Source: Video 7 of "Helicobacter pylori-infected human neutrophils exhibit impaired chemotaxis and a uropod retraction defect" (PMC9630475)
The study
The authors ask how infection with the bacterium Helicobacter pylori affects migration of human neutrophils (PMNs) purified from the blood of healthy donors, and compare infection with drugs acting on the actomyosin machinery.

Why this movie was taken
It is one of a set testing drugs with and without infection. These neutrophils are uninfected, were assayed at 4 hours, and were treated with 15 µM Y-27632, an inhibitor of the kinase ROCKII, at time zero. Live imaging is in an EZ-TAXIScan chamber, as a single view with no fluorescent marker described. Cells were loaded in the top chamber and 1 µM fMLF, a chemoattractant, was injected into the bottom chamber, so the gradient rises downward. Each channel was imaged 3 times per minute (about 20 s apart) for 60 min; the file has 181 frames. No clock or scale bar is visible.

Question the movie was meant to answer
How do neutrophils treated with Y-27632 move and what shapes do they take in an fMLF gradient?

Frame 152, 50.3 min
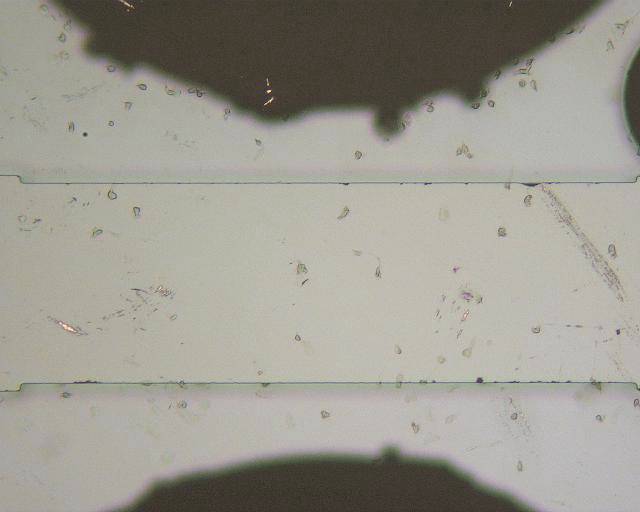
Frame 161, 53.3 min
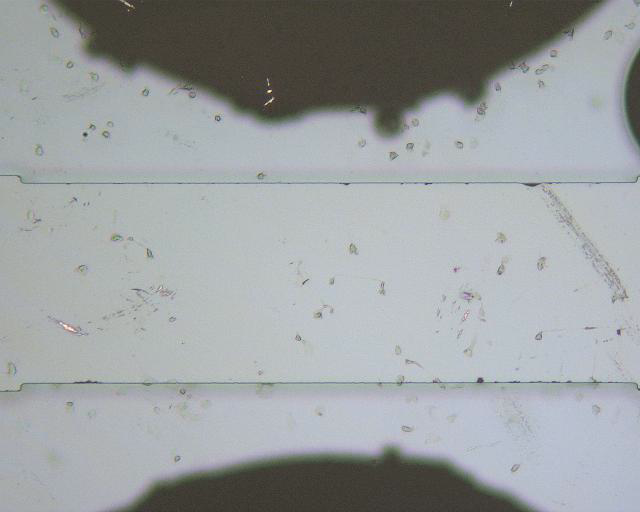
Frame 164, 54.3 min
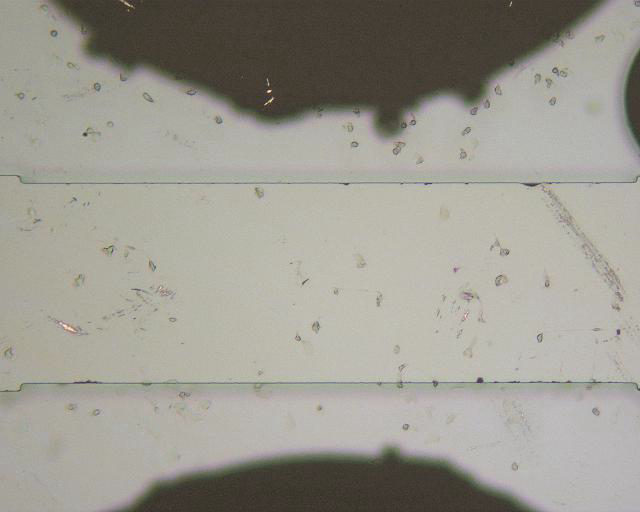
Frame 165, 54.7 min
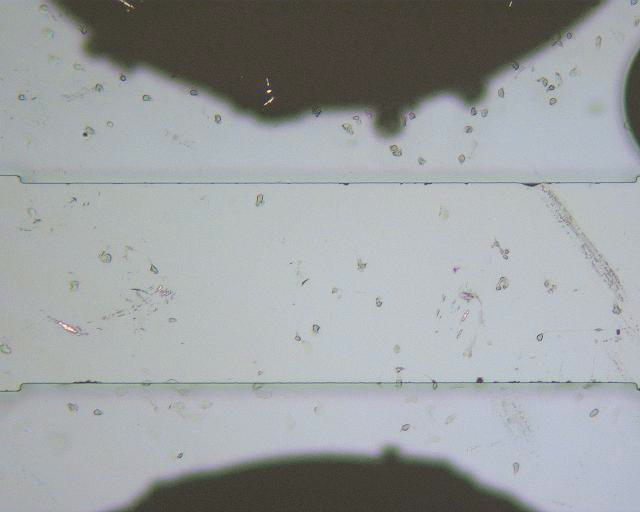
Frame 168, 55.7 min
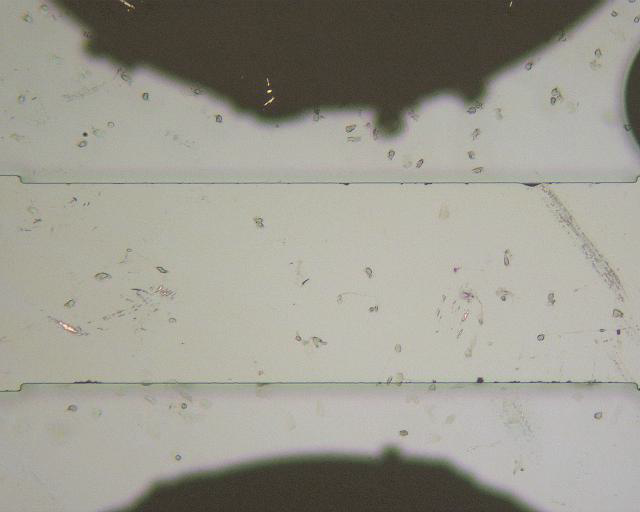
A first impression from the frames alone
One neutrophil apparently pulls itself apart and leaves a smaller, coherent piece that keeps moving. Seen: a single outline becomes lobed, arches by 47 min, and becomes a larger and a smaller body on a thread. Their separation goes from about 37 to 66, 46 and then 60 µm (assuming a 260 µm channel). The thread parts close to the smaller piece at about 57.3-57.7 min and is drawn toward the larger body. The smaller piece stays coherent and shifts sideways without descending, while the larger body keeps advancing. Established: neutrophil fragments without a nucleus can crawl and respond to chemoattractant, and ROCK-myosin II helps retract the rear. Inference: two Rac-driven fronts may have severed one cell into a motile fragment that still moves but tracks the gradient less well. Two cells entering overlapped remain possible, and an untreated pair in the study also snaps a thread, so the drug may not be required.

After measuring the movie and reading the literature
A neutrophil splits into two moving pieces
A drug-treated human neutrophil stretched into two bodies joined by a thread that then snapped, leaving a smaller piece that kept moving; one untreated cell in another movie did the same, so the drug is not strictly needed, and motile pieces of white blood cells are already known.

What could not be tested comes first. There is no nuclear, membrane or Rac marker, so whether the small piece lacks a nucleus and why the cell split are unknown. No event rate with and without drug was obtained, because the automatic search failed.

A migrating neutrophil normally keeps one front and pulls in its rear. Here one Y-27632-treated cell kept two advancing ends and came apart. It is one body in the loading well (frames 113-118), then faint; it crosses the ledge as two bodies, joined by a thread, and merges by 132. On the terrace it separates again from frame 150, stays tethered about eight minutes, and the thread breaks beside the smaller body at 57.3-57.7 min. The thread also looked interrupted at 153-160 but was continuous later; only the last break is followed by its retraction.

The parent measures 194 px and the pieces 90 and 126, a sum 1.15 times the parent. Neighbours measure 161 and 172, so the sum is 1.30-1.39 times one cell, where two would give about 2. This favours one cell at about 85%, and leaves about 12% for two cells stuck together.

By eye, six tethered pairs were followed: two here, two in the untreated 4 h movie, one in the untreated 8 h movie, one in the Y-27632 8 h movie. Three severed, one only probably; three rejoined. One of three untreated pairs severed, beside a scratch, about nine minutes after splitting, and its small piece kept moving. So the drug is not strictly required. Whether it makes splitting commoner is untested.

Poor gradient tracking is not supported. The small piece descended 70 µm while tethered, the larger 62; it drifted sideways only in the last 2.7 min. The untreated fragment went on descending about 27 px after its break, whereas the Y-27632 8 h piece shifted little.

The paper reports and counts the precursor, dumbbells with ruffles at both ends, with nuclear lobes at either or both poles. Snapping and free pieces were not found in the passages and Figs 1, 5 and 7 that were examined; other figures were not opened. The nearest opened paper shows dendritic cells torn into motile pieces by competing protrusions when microtubule or RhoA control is disturbed. Motile neutrophil cytoplasts are also known. What is left as new is narrow: the same outcome in human neutrophils on a plain terrace, in one treated and one untreated cell.

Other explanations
1. Two cells entered overlapped and stuck: about 12%. For: two bodies at the ledge at 126-130, merging at 131-132; sum 1.30-1.39 x a neighbour. Against: one cell at 113-118; pieces 90 and 126 px against 161-172.

2. Shed tail or debris: about 3%. Against: the small piece is 40% of the summed area, changes shape, and descended 70 µm with the other body before the break.

3. Drug-specific failure: about 10% as a requirement. Against: V1 splits and severs untreated; V1 and V3 each show a split that rejoins. A higher rate under the drug is untested.

4. Surface scratch or obstacle starts the split: possible. For: the only untreated severing begins beside a scratch, and the main cell first became a pair at the ledge. Against: the main cell's final split is on clear surface.

5. Imaging artefact: under 2%. Background colour varies, static marks do not move.

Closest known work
Nearest opened: PMC7265309. Dendritic cells without microtubules or Lfc, or given Y-27632 plus nocodazole, let competing protrusions advance until they rupture into motile pieces, 'migratory cytoplasts'. Same: competing ends, rupture, moving pieces. Differs: dendritic cells, branched channels or collagen; in its path-choice movie rupture is seen only in drug-treated cells. Left as new: the same outcome in human blood neutrophils on a plain terrace, with 1 Y-27632 cell and 1 untreated cell clearly severed.

PMC3694118 (opened): cites heat-made motile pieces of human PMNs (cytokineplasts) and shows a monocyte cut by a PMN. Differs: heat or another cell does the cutting.

PMC13419584 (opened, preprint): motile neutrophil cytoplasts in inflamed mouse lung. Differs: tied to PAD and nuclear remodelling, not fission.

PMC10150694 (abstract only): HL60 cells resolve competing fronts in bifurcating channels; no severing in the abstract.

PMC3808352 (search opening only): uropod retraction defect without filamin-A.

From memory only, untested: Houk 2012, PMC3308728 (unavailable); DOCK8 cytothripsis (not found).

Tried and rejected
Automatic search for small tracks: dominated by scratches, debris and edges, so no event rate is given. First area measure: masks included thread or merged bodies. A run of the second gave no output. V1 parent area (260 px, n=4 frames) inflated by an adjacent scratch. 'Fragment tracks the gradient less well' rejected: rests on 8 frames of one piece, and the V1 fragment kept descending. Literature searches for spontaneous neutrophil fission found no direct match, which is weak evidence of absence.

